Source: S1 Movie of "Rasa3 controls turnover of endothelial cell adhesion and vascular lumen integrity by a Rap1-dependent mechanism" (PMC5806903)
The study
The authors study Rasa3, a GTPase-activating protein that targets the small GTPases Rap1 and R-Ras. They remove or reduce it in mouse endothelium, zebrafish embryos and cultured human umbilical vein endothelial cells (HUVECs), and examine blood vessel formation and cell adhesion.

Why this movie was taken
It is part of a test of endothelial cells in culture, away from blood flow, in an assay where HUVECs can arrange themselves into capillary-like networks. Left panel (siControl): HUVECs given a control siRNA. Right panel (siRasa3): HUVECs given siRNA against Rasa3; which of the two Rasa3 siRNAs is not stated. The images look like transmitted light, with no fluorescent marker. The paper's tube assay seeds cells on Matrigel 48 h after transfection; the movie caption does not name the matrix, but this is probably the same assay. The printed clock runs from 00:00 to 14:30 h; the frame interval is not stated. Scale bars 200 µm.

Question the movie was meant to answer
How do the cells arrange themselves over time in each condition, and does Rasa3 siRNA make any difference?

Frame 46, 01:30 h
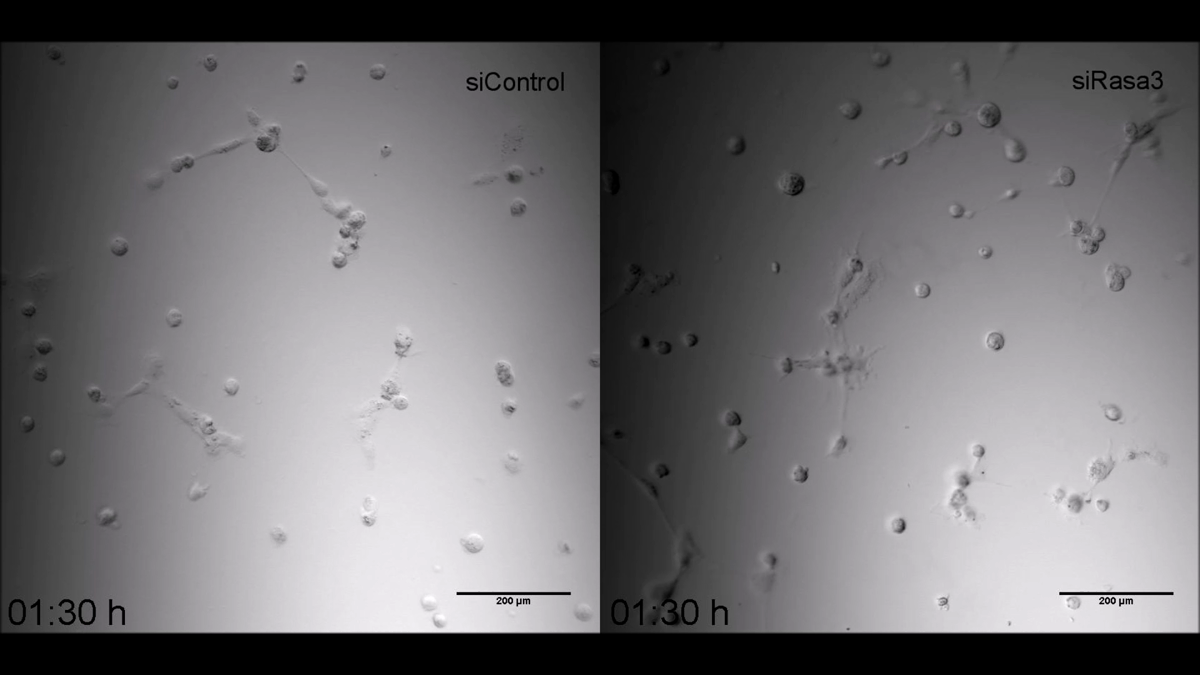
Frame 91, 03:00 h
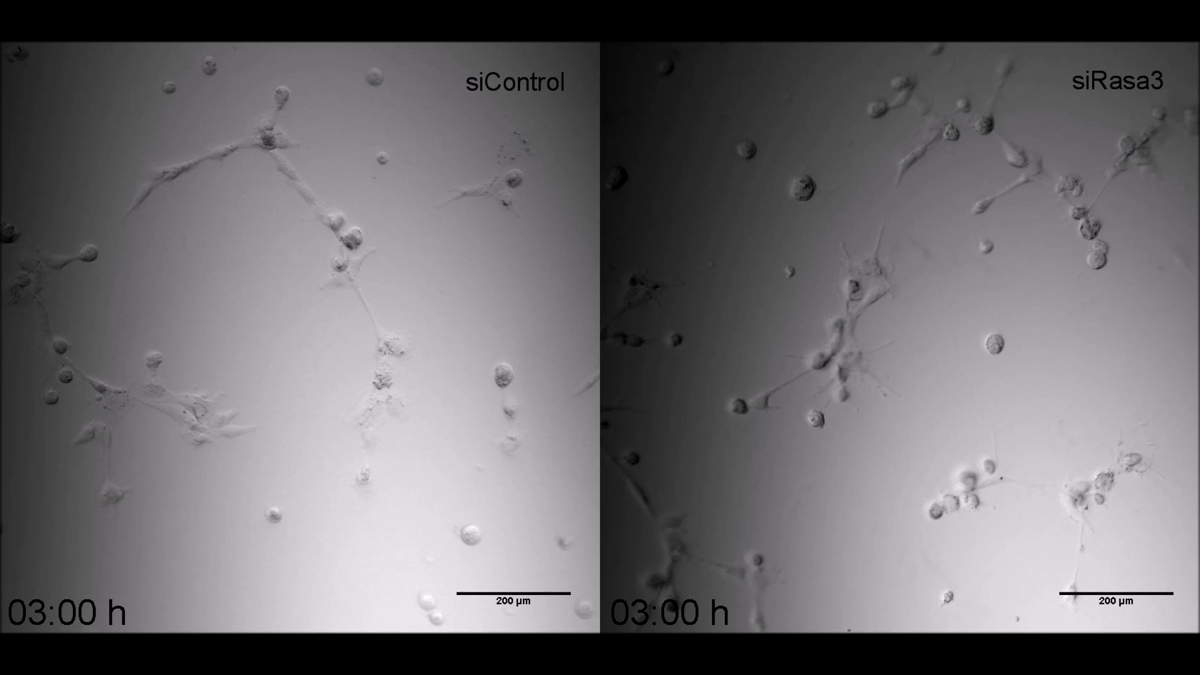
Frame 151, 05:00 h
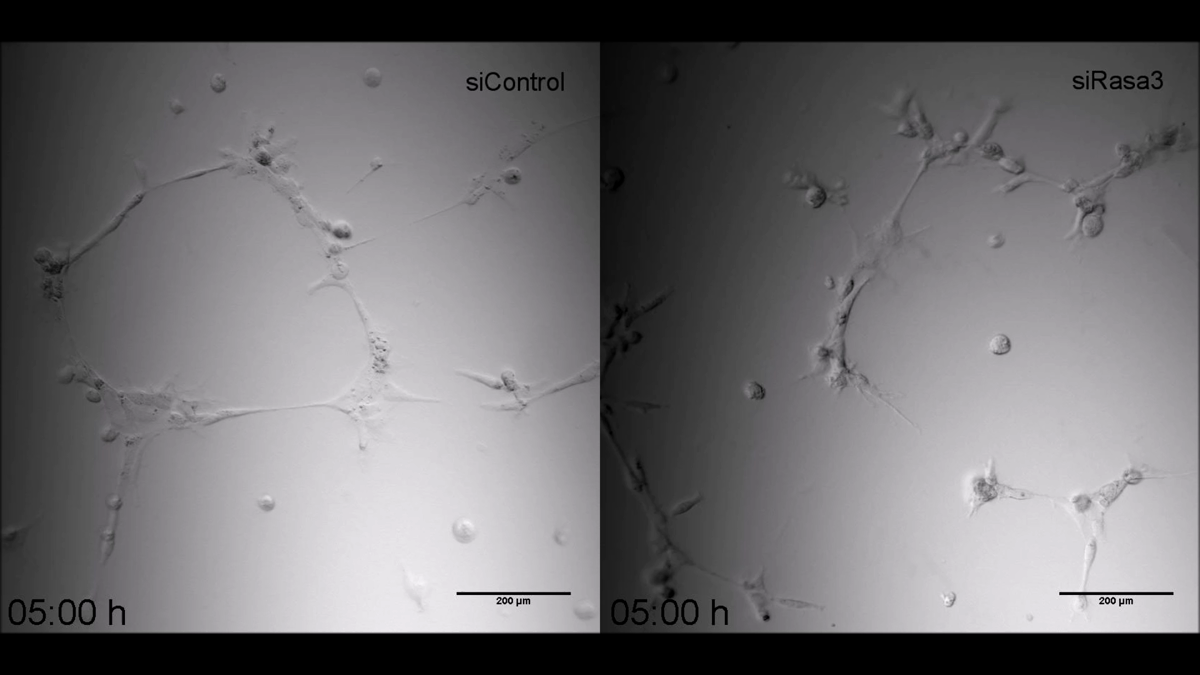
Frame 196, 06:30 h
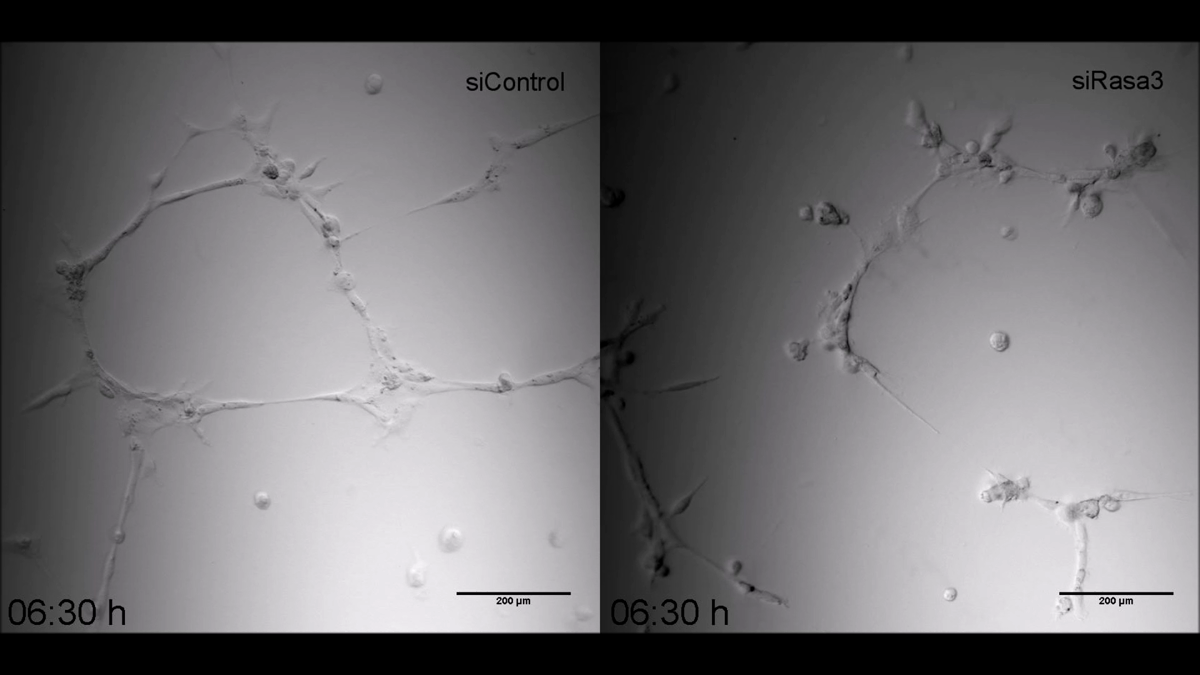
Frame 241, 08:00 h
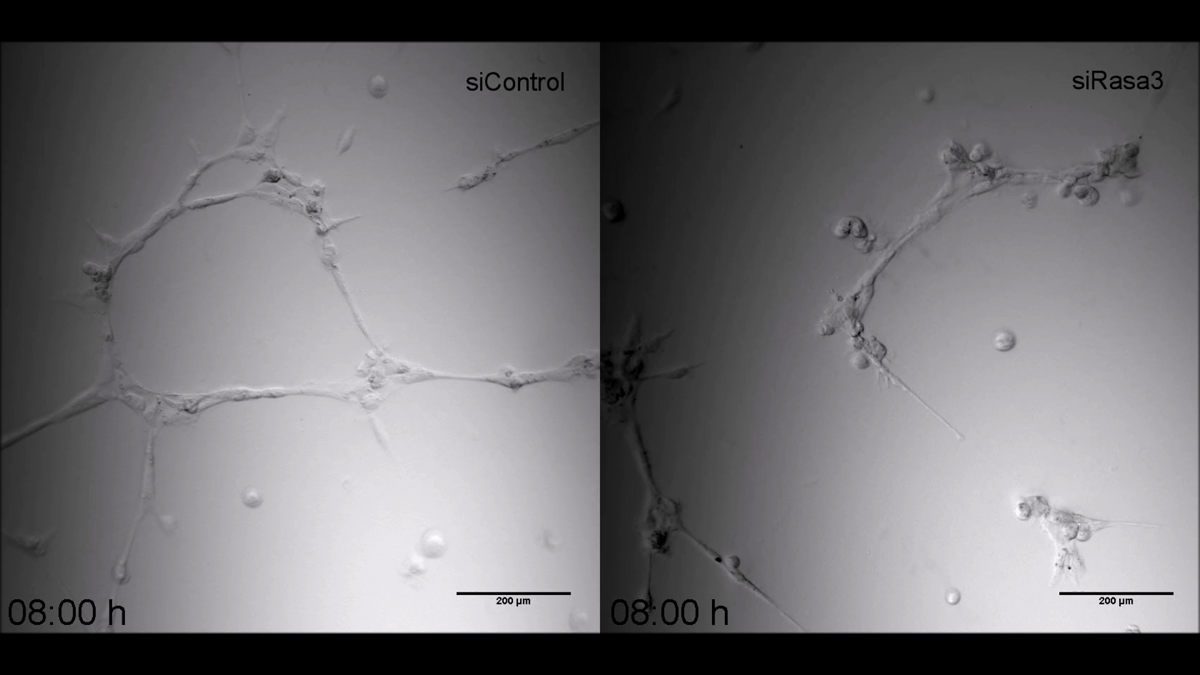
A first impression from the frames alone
Two unconnected siRasa3 groups point processes toward each other, then both withdraw in the same interval. Seen: the central group's fan of processes (01:00-04:30) reduces to one long straight process directed at the lower cluster by about 05:30. The lower cluster shows fine spikes on the side facing it at 03:00-04:00 and a short slanted spike at 06:30-07:00. No contact is visible. The process tip stops advancing and the cluster pulls away between 07:30 and 08:00. Established: endothelial cells on compliant gels can sense one another through matrix strain, and chemical guidance is also possible. Inference: long-range guidance looks intact after Rasa3 siRNA and the failure may lie in the last step of capture. The joint reversal could mean that a shared strained band of gel lost tension when the cluster lost its outward anchor.

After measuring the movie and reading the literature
A cell process points at a neighbouring group
In one gap between two clumps of blood-vessel cells lacking Rasa3, a process points at the other clump and later withdraws, but the clump was already shrinking away hours earlier, and a faint line running ahead of the process, also seen in two other gaps including one with normal cells, means hidden contact cannot be ruled out.

Two tests that the first reader's mechanism needs come first. Gel strain across the gap cannot be measured: there are no beads and bare gel does not track. Whether processes aim better than chance cannot be tested with one long process in one gap.

On soft basement-membrane gel, endothelial cells send out processes, join into cords and pull. In the siRasa3 panel a fan of processes resolves to one straight process by 5.5-6 h, which stays within 5 degrees of the bearing to the neighbouring cluster at 15 of 15 steps from 5 to 12 h (hand-read, not independent). A cluster spike shares that axis at 6.5-7 h; the earlier one, at 3-4 h, does not.

The joint reversal is not supported. The tip does turn back after 7.5 h, but the cluster's near edge recedes at 12 of 12 steps from 3 to 9 h, and tip and edge steps are uncorrelated (r = 0.13, n = 12). The cluster is balling up about a centroid that hardly moves sideways. Images come only every 30 minutes.

Absence of contact is unsafe, but contact is not shown either. Beyond the tip, a faint straight line on the axis beats all matched placements at 4 of 4 steps from 8.0 to 9.5 h. Split up, it holds in the middle third at 2 of 4 steps and in the half nearest the cluster at only 1 of 6. It may be a forward filament or fibre of the process that never reached the cluster.

A clearer line joins the left-hand siRasa3 group to the same arc at 8 of 8 steps from 7 to 12 h while the gap lengthens to about 262 micrometres. In siControl, a process from the right reaches for the ring, a line is found at 7 of 8 steps from 4.5 to 8.5 h, and the two separate by 8.5 h. Comparison lines without facing processes gave 0 of 12. Failed linking is therefore seen in both conditions; one control event says nothing about rates.

Whether the lines are cell or matrix, carry tension or guide cells is untested. The paper reports hypocellular, unstable branches and plots endpoint tube length. Matrix-borne guidance and aligned fibres spanning up to 300 micrometres between endothelial cells are published, as is contraction-driven loss of links. What is left is one siRasa3 gap whose line stretched for about 5 h without becoming a cord: a modest lead.

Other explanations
1. Guidance by gel strain without contact (first reader): fits the collinearity in 1 gap and is published for endothelial cells. The test it needs, beads or trackable gel, cannot be run: gel patches do not track. About 0.4 as a contributor.
2. Joint reversal by release of a shared strained band: evidence is against it. The cluster recedes from 3 h; loss of its outward anchor should let its near edge move into the gap, but it keeps receding; r = 0.13; the line is clearest after the supposed release; an unspread round cell bordering the gap moves about 3 px at 7.5-8.0 h (such cells also drift on their own). About 0.07.
3. Thin forward filament or retraction fibre of the process itself, not reaching the cluster: fits the missing outer half. About 0.4 for the central line.
4. Chance direction of the one surviving process: about 0.15; a bearing census could not be made.
5. Filter or compression artefact: about 0.1 for the central gap; comparison lines 0 of 12 argue against it.
6. Last-step capture defect specific to siRasa3: not supported. 1 siControl gap also shows process, line (7 of 8 steps) and separation by 8.5 h. One event cannot compare rates, so a difference in frequency is untested.

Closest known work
Nearest: PMC6327038 (opened at matching passages): HUVECs on Matrigel reorganise matrix by force; in the paper's fibre discussion aligned fibres span neighbouring cells up to 300 um and may direct extension. Same: cells, gel, length scale. Different: no Rasa3; matrix labelled.
PMC10797481 (opened at passages): endothelial pairs extend towards each other after fibres align; aligned fibres not seen when cells failed to make contact. Different: synthetic fibres.
PMC6834294 (opened at passages): contractility tears cell-Matrigel links and opens holes. Different: carcinoma cells and model.
PMC8484440 (opened at passages): EPAC2/Rap1 on Matrigel; no thread result in what was read.
PMC4476149 (search result only): nanotubes over 100 um between endothelial cells.
Left as new: only that in one siRasa3 gap a line persisted about 5 h and lengthened to about 262 um without becoming a cord.

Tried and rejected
Gel texture as beads: most cell-free patches correlate below 0.5, so strain cannot be measured; the one well-tracked smudge may be dust. Round cells as markers: usable but some drift. siRasa3 panel registration follows cells. Gap to cluster centre jumps at 8.5 h in a check because the segment was switched; left edge used. Outer-half test: failed at 5 of 6 steps, so my first draft's spanning thread was narrowed from 0.75 to 0.5. Left-gap line at 5.0 h scores high before a process is clear: not counted. siControl lower gap significant at 3.0 h, not 3.5 h: not counted. siControl right-gap segments vary in length and some touch process ends (own-mask up to 0.07). Bearing census: too few free processes.

